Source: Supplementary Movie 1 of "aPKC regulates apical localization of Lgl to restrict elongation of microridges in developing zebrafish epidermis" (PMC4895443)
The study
The authors ask how microridges, actin-based protrusions on the apical surface of peridermal cells (the outermost layer of the epidermis), are formed, and whether the cell polarity regulators aPKC and Lgl take part. They use mutants, morpholino knockdown, overexpression, drugs and live imaging in zebrafish embryos.

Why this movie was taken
It is the wild-type reference for the early time window, to be compared with aPKC-deficient embryos. Peridermal cells of an anaesthetised living embryo express LifeActRFP, which labels F-actin (shown in grey), from an injected plasmid, so only clones of cells are labelled. Single panel, confocal, 63x oil objective; stacks were taken at 0.411 µm intervals, but whether a slice or a projection is shown is not stated. 19-22 hours post fertilization (hpf), one frame per 12 min, 15 frames, played at 6 frames per second. No clock or scale bar is printed. The yellow box appears to mark the area enlarged in Supplementary Movie 2.

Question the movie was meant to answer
How do the apical microridges of wild-type peridermal cells behave over this period, and does their length or arrangement change?

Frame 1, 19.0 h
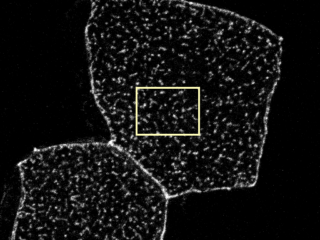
Two neighbouring periderm cells, flat and polygonal, are building actin protrusions on the apical surface they expose to the outside. LifeActRFP reports F-actin in two places: a continuous cortical band at the cell borders, which probably includes the actin belt tied to the junctions, and a scatter of small structures across the apical face. The dark surroundings are presumably occupied by periderm cells that do not express the plasmid.

In mature fish epithelia, microridges are long, winding, actin-filled folds, thought to help hold mucus and protect the surface. Work in other settings suggests that they arise when short actin pegs join or extend, with branched actin assembly and cortical contraction contributing. aPKC and Lgl, which help define apical and basolateral domains, could set how far this elongation goes; this wild-type cell pair supplies the baseline.

At 19 h the system is at an early stage. Most apical actin is in separate dots and short rods, with only a few curved or branched pieces, and they show no obvious common orientation. Both cells look alike in this. The sparser, dimmer patch in the larger cell may reflect surface curvature out of focus rather than fewer protrusions. Whether these units lengthen, merge or simply turn over cannot be judged from one frame.

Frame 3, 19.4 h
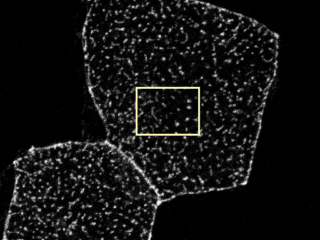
The two cells are remodelling their apical actin faster than the sampling can follow. Between frames 12 min apart, most dots and rods cannot be matched one to one, while the cortical bands at the borders persist and the neighbours stay joined. This suggests that individual protrusions assemble, disassemble or move within minutes, probably by actin polymerization and severing, although a slight change of focus could also swap some structures.

The population has hardly matured: dots and short rods still dominate both cells. By 19.4 h the larger cell does have several longer pieces, including thin arcs near its border and a curved filament in the boxed region, so short units may be joining or extending here and there. One such frame does not establish a trend, and these pieces may not last.

The dim patch of the first frame now contains distinct dots while sparseness appears elsewhere, so it was not a fixed protrusion-poor domain. Small shifts of both outlines probably reflect movement of the growing embryo.

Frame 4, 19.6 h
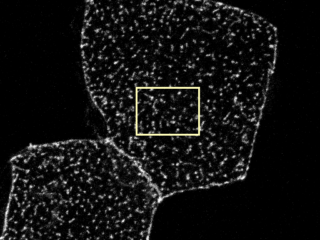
The apical actin keeps turning over without a net gain in length. The ring near the larger cell's outer border and most of the longer pieces seen at 19.4 h are no longer recognisable. A short curved piece in the boxed region could be what remains of the earlier filament, but drift of the tissue makes that match uncertain. Meanwhile, other longer pieces have appeared, including a wavy filament in the upper part of the larger cell and a thin arc near its lower border. Elongation therefore looks local and reversible so far, probably because assembly or joining of short units is offset by disassembly or breakage.

The neighbours stay joined, but part of their shared border now shows two closely spaced actin strands. These could be the two cells' separate cortical bands, since both express LifeActRFP, seen as the junction tilts. Beside it, the smaller cell shows hazy actin with few crisp dots, possibly cortex slightly below the protrusions, so a focus change is as likely as local loss.

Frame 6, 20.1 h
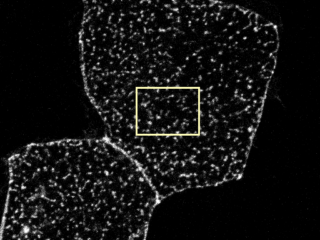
The apical actin still turns over without elongating overall: dots and short rods dominate both cells at 20.1 h, and the boxed region has a different set of short pieces, none clearly longer than before. What differs is the rim of the larger cell. Rods lined up roughly perpendicular to its border near the upper outer corner at 19.9 h, and by 20.1 h branched strands and small loops join the cortical band there, along the outer side and at the lower corner. Peripheral protrusions may be linking to one another and to the band, although a slight tilt could bring cortical actin into view. A ring near this border was lost earlier, so these may not last either.

The shared border is again mostly one band and crisp dots have returned beside it, favouring tilt or focus over local protrusion loss. The smaller cell now has a star-shaped actin cluster and a bright focus, the latter already present at 19.9 h; their nature is unclear. Faint wisps outside the larger cell's outer border could be basolateral protrusions reaching under its unlabelled neighbour.

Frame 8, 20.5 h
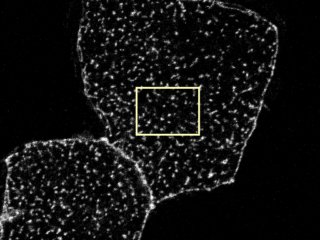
The periderm cells keep rebuilding their apical actin without net elongation: dots and short rods still dominate both at 20.5 h, including the boxed region. The rim loops and branches of the larger cell were mostly transient. An arc at its lower corner was still present at 20.3 h, but by 20.5 h the band there and along the outer side is smoother. A few longer pieces, such as a branched filament near the outer border, appear in turn, fitting reversible local joining or growth.

The larger cell now shows paired actin strands along stretches of its borders with unlabelled neighbours. Both strands must therefore belong to this one cell, perhaps junctional belt and deeper lateral cortex seen as the edge tilts, so the earlier doubling at the shared border need not have meant two cells' bands. The outer wisps lengthened at 20.3 h and then shrank, suggesting dynamic protrusions. In the smaller cell, the star-shaped cluster has dispersed or left focus. The bright focus shifted toward the border, where a hazy actin patch now lies, possibly the same structure.

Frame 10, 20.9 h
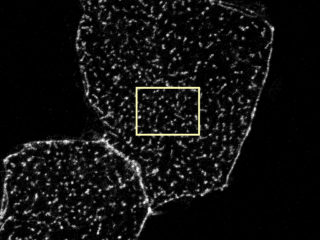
The larger cell shows how short-lived elongation is at this stage. Near its meeting point with the smaller cell, a long curved actin strand ran inward from the border at 20.7 h, but by 20.9 h only short, separate oblique strands lie there. The arc may have broken up or been disassembled, though a tilt of the edge could also have removed it from view. Elsewhere dots and short rods still dominate; the larger cell may have slightly more rods than the smaller one, and the boxed region holds a small angled piece, but neither amounts to a trend.

The shared border has gone from smoothly curved to more angular, with hazy actin at the bend. Uneven junctional tension could do this, as could tilt. A short actin spike now points from the lower shared corner toward unlabelled neighbours, possibly a basolateral protrusion. In the smaller cell, the border patch became a compact bright focus at 20.7 h and was gone by 20.9 h, leaving paired strands, so it was probably a transient actin accumulation.

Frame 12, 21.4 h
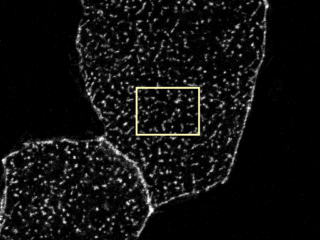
The larger periderm cell changes shape abruptly while its apical actin keeps turning over. Between 20.9 and 21.1 h its upper outer corner jumps away from the smaller cell, nearly out of view, by about a sixth of the length of that side, and it stays there at 21.4 h, whereas the corners shared with the smaller cell barely move. Whole-tissue drift therefore cannot explain it. A step this fast is more likely a local pull, perhaps from an unlabelled neighbour, than steady growth of the embryo, although surface tilt could contribute.

At 21.4 h this cell shows a few straight oblique rods, but its actin pieces are on average no longer than before and not significantly aligned, so the new shape has not visibly lengthened or ordered the protrusions. A hooked filament and a strand inside the outer border seen at 21.1 h are already unrecognisable, and the boxed region still holds only short pieces, so elongation remains reversible.

The smaller cell, where dots dominate, now carries about a fifth fewer of them than at 19.0-20.5 h, while its neighbour's density has not fallen. Disassembly may be starting to outpace assembly in this one cell. The shared border is smoothly curved again and the corner spike has almost gone, so both the angular bend and the spike were short-lived.

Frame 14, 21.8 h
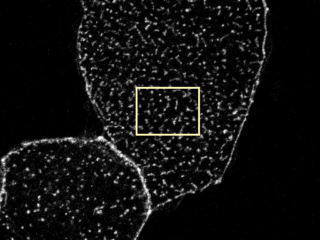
The smaller periderm cell is losing apical protrusions while its neighbour keeps rebuilding its own. It shows fewer, slightly fainter dots at 21.8 h, about a third below the density of 19.0-20.5 h, which continues a decline already under way at 21.4 h. The remaining dots are as narrow as before, which would not be expected if the focal plane had slipped below the apical surface, so net disassembly of protrusions is the likelier reading. Its cortical band keeps its width, so the border actin is spared. Fine wisps beyond several borders are probably basolateral protrusions.

In the larger cell turnover continues without lasting elongation. The straight oblique rods of 21.4 h were not retained. Longer curved filaments above the boxed region and loops near the outer border appeared at 21.6 h, and most are unrecognisable by 21.8 h. Rods now point in various directions. The boxed region holds mostly dots and short pieces, plus one arc about as long as the curved filament of 19.4 h.

The larger cell's outline is slightly more rounded: its lower outer corner has moved toward the smaller cell and its upper one has returned a little, so the earlier shape change does not look like steady stretching.

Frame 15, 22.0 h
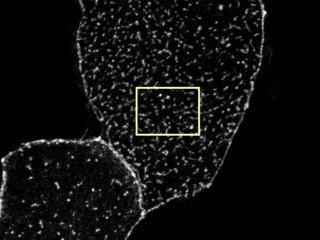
The smaller periderm cell is dismantling its apical protrusions. By 22.0 h it has lost about 60% of the dots it had at 19.0-20.5 h, some 40% of the remainder in the last 12 minutes alone, which leaves scattered dots and short rods over a slightly stronger diffuse actin haze. The survivors are as bright and narrow as ever and the neighbour's array is undiminished, so a slipped focal plane or bleaching is unlikely and the loss is probably real and confined to this cell. In zebrafish epidermis at 30 hpf, microridges likewise shrink to sparse foci and near-uniform actin just before cytokinesis (PMC4309568), so this cell is probably preparing to divide. No furrow is visible, but part of the cell lies out of view.

The larger cell ends the 19-22 h window still turning over dots and short rods, with no sustained elongation. A ring in its upper part, a curved strand leaving the border near the smaller cell and a faint row of rods from the boxed region toward the outer border are new. A wavy filament near its lower end may be a longer version of one seen at 21.8 h, so a few units may persist and extend while most are replaced.

The shared border is partly doubled again and has shifted toward the smaller cell along with the larger cell's lower end, while the border's upper corner barely moved, so the tissue is deforming locally.

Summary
The two neighbouring periderm cells keep a persistent cortical actin band at their borders while rebuilding the actin protrusions on their apical faces. At 19.0 h LifeActRFP shows mostly separate dots and short rods. From 19.4 h most cannot be matched across 12-min intervals; frames 12 min apart resemble each other no more than frames over an hour apart, so the protrusions probably assemble, disassemble or move within minutes. Longer arcs, rings and branches appear throughout, for example at 19.6, 20.5 and 21.6 h, but few can be followed, so local joining or growth seems to be offset by breakage or disassembly. A wavy filament may have lengthened between 21.8 and 22.0 h. Between 20.9 and 21.1 h the larger cell's upper outer corner jumps away from the smaller cell, and the cell later looks tapered and rounder. The smaller cell thins its dots from about 21 h, by a fifth at 21.4 h, a third at 21.8 h and about 60% at 22.0 h, while its neighbour does not; this is probably real disassembly. The neighbours stay joined throughout.

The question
The movie answers it for this one pair of cells. Wild-type apical protrusions remain mostly dots and short rods from 19 to 22 h, constantly rearranging without sustained elongation or a lasting common orientation. In the larger cell the mean length of the actin pieces does not rise between the first and last hour, and the share of long pieces does not grow. The same measure rises by about 30% in the study's companion movie of an aPKC-deficient embryo at this age, so it can detect elongation; that comparison, not this movie, bears on what aPKC does. The smaller cell after about 21 h should not be used for length, because its protrusions are disappearing. Two cells and 12-min sampling prevent tracking of single protrusions, so joining and growth cannot be told apart here.

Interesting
1. The smaller cell loses most of its protrusions by 22.0 h, over a slightly stronger diffuse actin haze and with its border bands intact, while its neighbour keeps a dense array. The remaining dots stay sharp and bright, so focus is unlikely to explain it. Microridges are known to shrink to sparse foci just before cytokinesis (PMC4309568). The study's companion movie of later wild-type stages opens with this same last frame: the smaller cell's dots are back one frame later, and almost five hours on the larger cell loses its dots in the same way just before a cleavage furrow forms across it. The smaller cell was therefore probably entering division, though its own furrow is not seen. A wider field with a nuclear marker would test this.

2. The larger cell changes shape while its shared upper corner moves little: its lower outer corner creeps toward the smaller cell from the start, the lower edge shortens by about a fifth over the movie, and the upper outer corner jumps outward in one interval. Uneven tissue tension, or division of unlabelled neighbours, could do this. I am fairly sure of the deformation, but not of its cause. Laser cuts of borders and labelled neighbours would test it.

3. Fine actin wisps extend beyond the labelled cells' borders, lengthening and shrinking around 20.3 h and present again near the upper shared corner at 22.0 h. They could be basolateral protrusions contacting neighbours. Confidence is moderate that they are dynamic, low for their position. Faster stacks with differently labelled neighbours would locate them.

